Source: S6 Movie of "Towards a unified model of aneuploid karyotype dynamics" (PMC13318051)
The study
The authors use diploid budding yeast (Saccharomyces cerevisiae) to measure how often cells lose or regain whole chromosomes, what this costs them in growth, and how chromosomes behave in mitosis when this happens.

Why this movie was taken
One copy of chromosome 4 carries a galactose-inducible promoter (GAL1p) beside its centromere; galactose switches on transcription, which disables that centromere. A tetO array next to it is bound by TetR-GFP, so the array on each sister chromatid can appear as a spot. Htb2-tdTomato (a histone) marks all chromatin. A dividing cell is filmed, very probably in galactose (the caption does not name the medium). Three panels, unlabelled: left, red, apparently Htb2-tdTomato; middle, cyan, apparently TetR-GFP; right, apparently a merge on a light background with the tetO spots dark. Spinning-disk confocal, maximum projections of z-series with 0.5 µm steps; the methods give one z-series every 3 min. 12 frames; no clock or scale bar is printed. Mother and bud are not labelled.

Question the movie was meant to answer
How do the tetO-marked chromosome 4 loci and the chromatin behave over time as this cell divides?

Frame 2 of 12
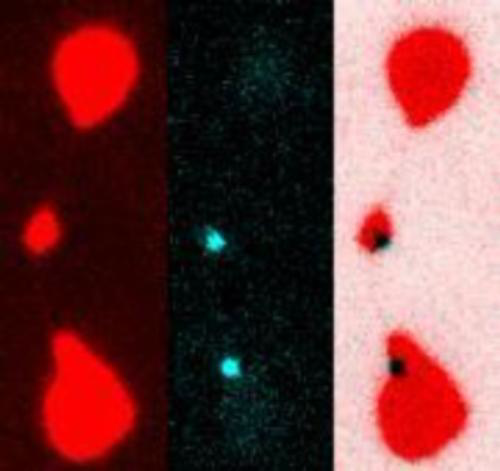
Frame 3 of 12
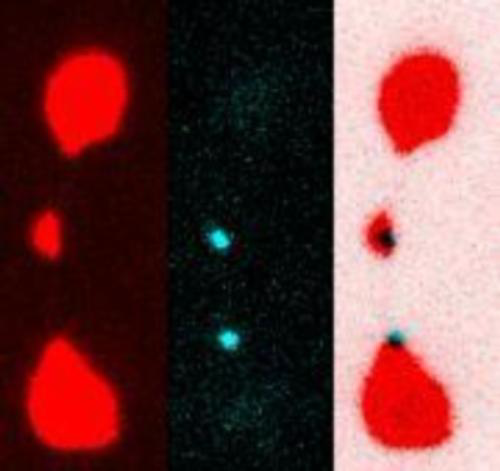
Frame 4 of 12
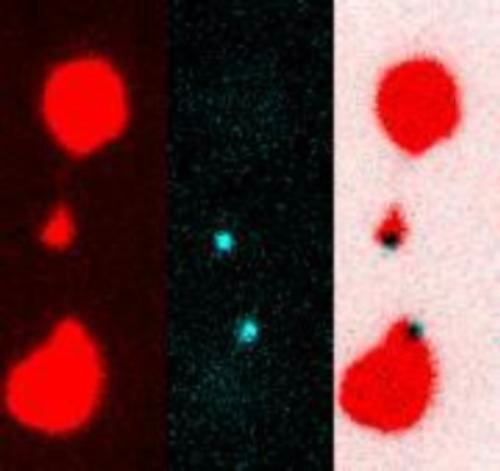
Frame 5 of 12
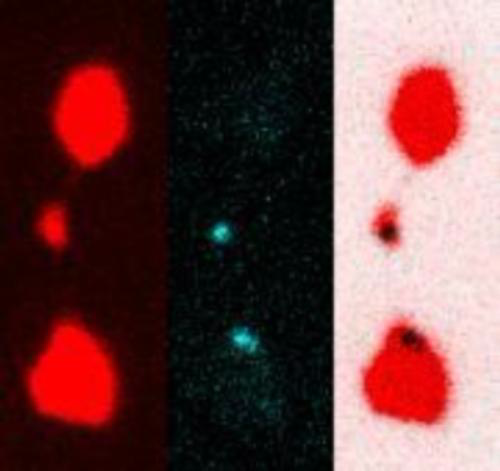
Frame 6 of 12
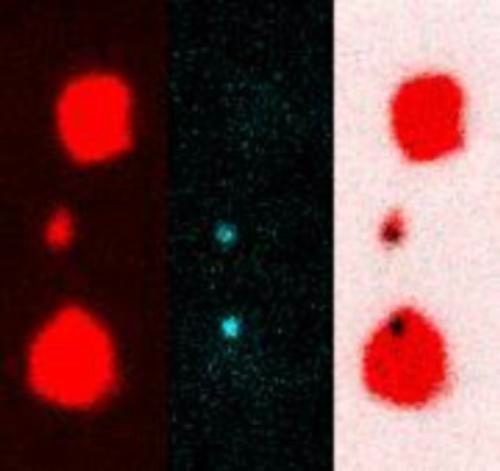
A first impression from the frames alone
The stranded sister stays parked near the midpoint for about five intervals while both nuclei move around it. Seen: from frames 2 to 7 the body keeps almost the same position along the division axis, close to the midpoint of the two masses, and shows only small sideways drift. Over the same frames the main masses close by about a quarter. A freely diffusing body, or one pulled by either nucleus, should not hold so still. Inference: it may be held at a fixed cell structure, most simply the bud neck, by a narrow nuclear bridge, the closing septum, or balanced tethers to both nuclei. The neck is not visible, so its position is a guess. The notes treat this mainly as a shrinking gap and do not single out the parking.

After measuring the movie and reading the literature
Stranded chromosome piece waits at division site, then drifts
In one filmed yeast cell, a small piece of chromatin carrying one copy of chromosome 4 stays at nearly the same height between the two nuclei for about 15 minutes and then drifts towards one of them, a behaviour the source paper already describes as waiting at the bud neck until the cells have divided.

When yeast fails to pull a chromosome to either pole, its DNA can be left stretched between the nuclei. Here one sister of chromosome 4, with its centromere switched off, ends up in a small chromatin body between them. Does the body stand still, and why?

What would settle the cause could not be tested: this movie has no neck, membrane or envelope marker, and no outline could be recovered. A search for a thread to the upper mass came out mostly negative once glow from the nuclei was allowed for, although a cruder test had looked strong.

The stillness itself is real in this one cell (1 of 1). Over frames 2-7 the axial range is 9.6 px, about 0.2 µm, while the main masses close by 26%. The body's share of the distance between them stays at 0.43-0.49, then rises to about 0.7 as it moves 63 px towards the lower mass. Recentring cannot create that. Three thresholds, two panels and the separate tetO channel agree.

Several measurements limit it. The body slides sideways by about 0.5 µm in the same frames, more than along the axis. The upper mass takes steps as small as the body's, and each nucleus is nearly as still along the axis in some other six-frame window. A random walk built from the body's later steps gives P = 0.005, but 0.06 once drift is removed.

The most likely reading, about 70%, is that the body is held at or near the bud neck and drifts into the mother after cytokinesis. The neck and the timing of cytokinesis come from the paper; what does the holding is untested. Balanced tethers and a chance still stretch remain possible.

The paper already reports the behaviour. Some tetO loci stay at the neck for extended periods and drift back slowly only after cytokinesis; prolonged neck localisation ends in severing and, in 38% of cases, a separate fragment. Fig 8C prints this very cell, with parking at 3'-18'. Among five other movies, a tetO spot lingers near the drawn neck in one, S4, for a single slow interval; the normal cell in S1 shows none. Only S5 has a histone marker, and no lone separate body stays parked in it. Severing of DNA left in the bud neck at cytokinesis is established. The only addition here is a position track for one cell, so interest is low.

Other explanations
The four readings below and above are shared out to 100%.
1. Balanced tethers to both nuclei, without the neck: about 15%. For: position stays at 0.43-0.49 of the separation. Against: thread evidence is mostly negative.
2. Slow diffusion with a chance still stretch: about 12%. For: five steps, P = 0.06 with drift removed, 0.5 µm sideways drift, and nuclei nearly as still in other windows. Against: axial slope changes from about -1.3 to +13 px/frame in two channels.
3. Recentring of the crop: about 3%. Against: the fractional position is independent of the crop.
Septum, nuclear bridge and residual links at the neck cannot be told apart here and are all inside the best explanation.

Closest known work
Nearest is the source, PMC13318051 (opened by passages): the same cell, with prolonged neck localisation and later slow drift stated. Left as new: only the position track of this one cell.
PMC12577367 (opened by passages): budding yeast Htb2 bridges with Myo1 and membrane markers, including a conditional CEN4 dicentric; bridges in top2-4 cells segregate after ring contraction. Passages read do not describe a parked separate body.
PMC11180013 (opened by passages): states that chromosomes remaining in the bud neck after cytokinesis are severed at abscission and that a lagging dicentric lies between the poles. Passages read do not follow a severed fragment's motion.
PMC8009378 (opened by passages): cell wall closure after cytokinesis severs dicentric DNA, citing Lopez 2015. Same severing logic.

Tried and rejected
A first thread test along body-to-mass lines gave large z values for a bud-side link in frames 4-7 (3.9-17) that were gone at frame 8, but it ignored glow from the bright neighbours. With glow modelled, only frame 4 (upper side) and frame 6 (lower side) passed the 97th percentile in red, and neither in the merge panel; most other frames were at or below prediction. Timed thread loss is therefore not claimed.
A search for the cell outline or neck in the dim red background found none.
The first report's 'only small sideways drift' and 'both nuclei move' throughout were rejected.

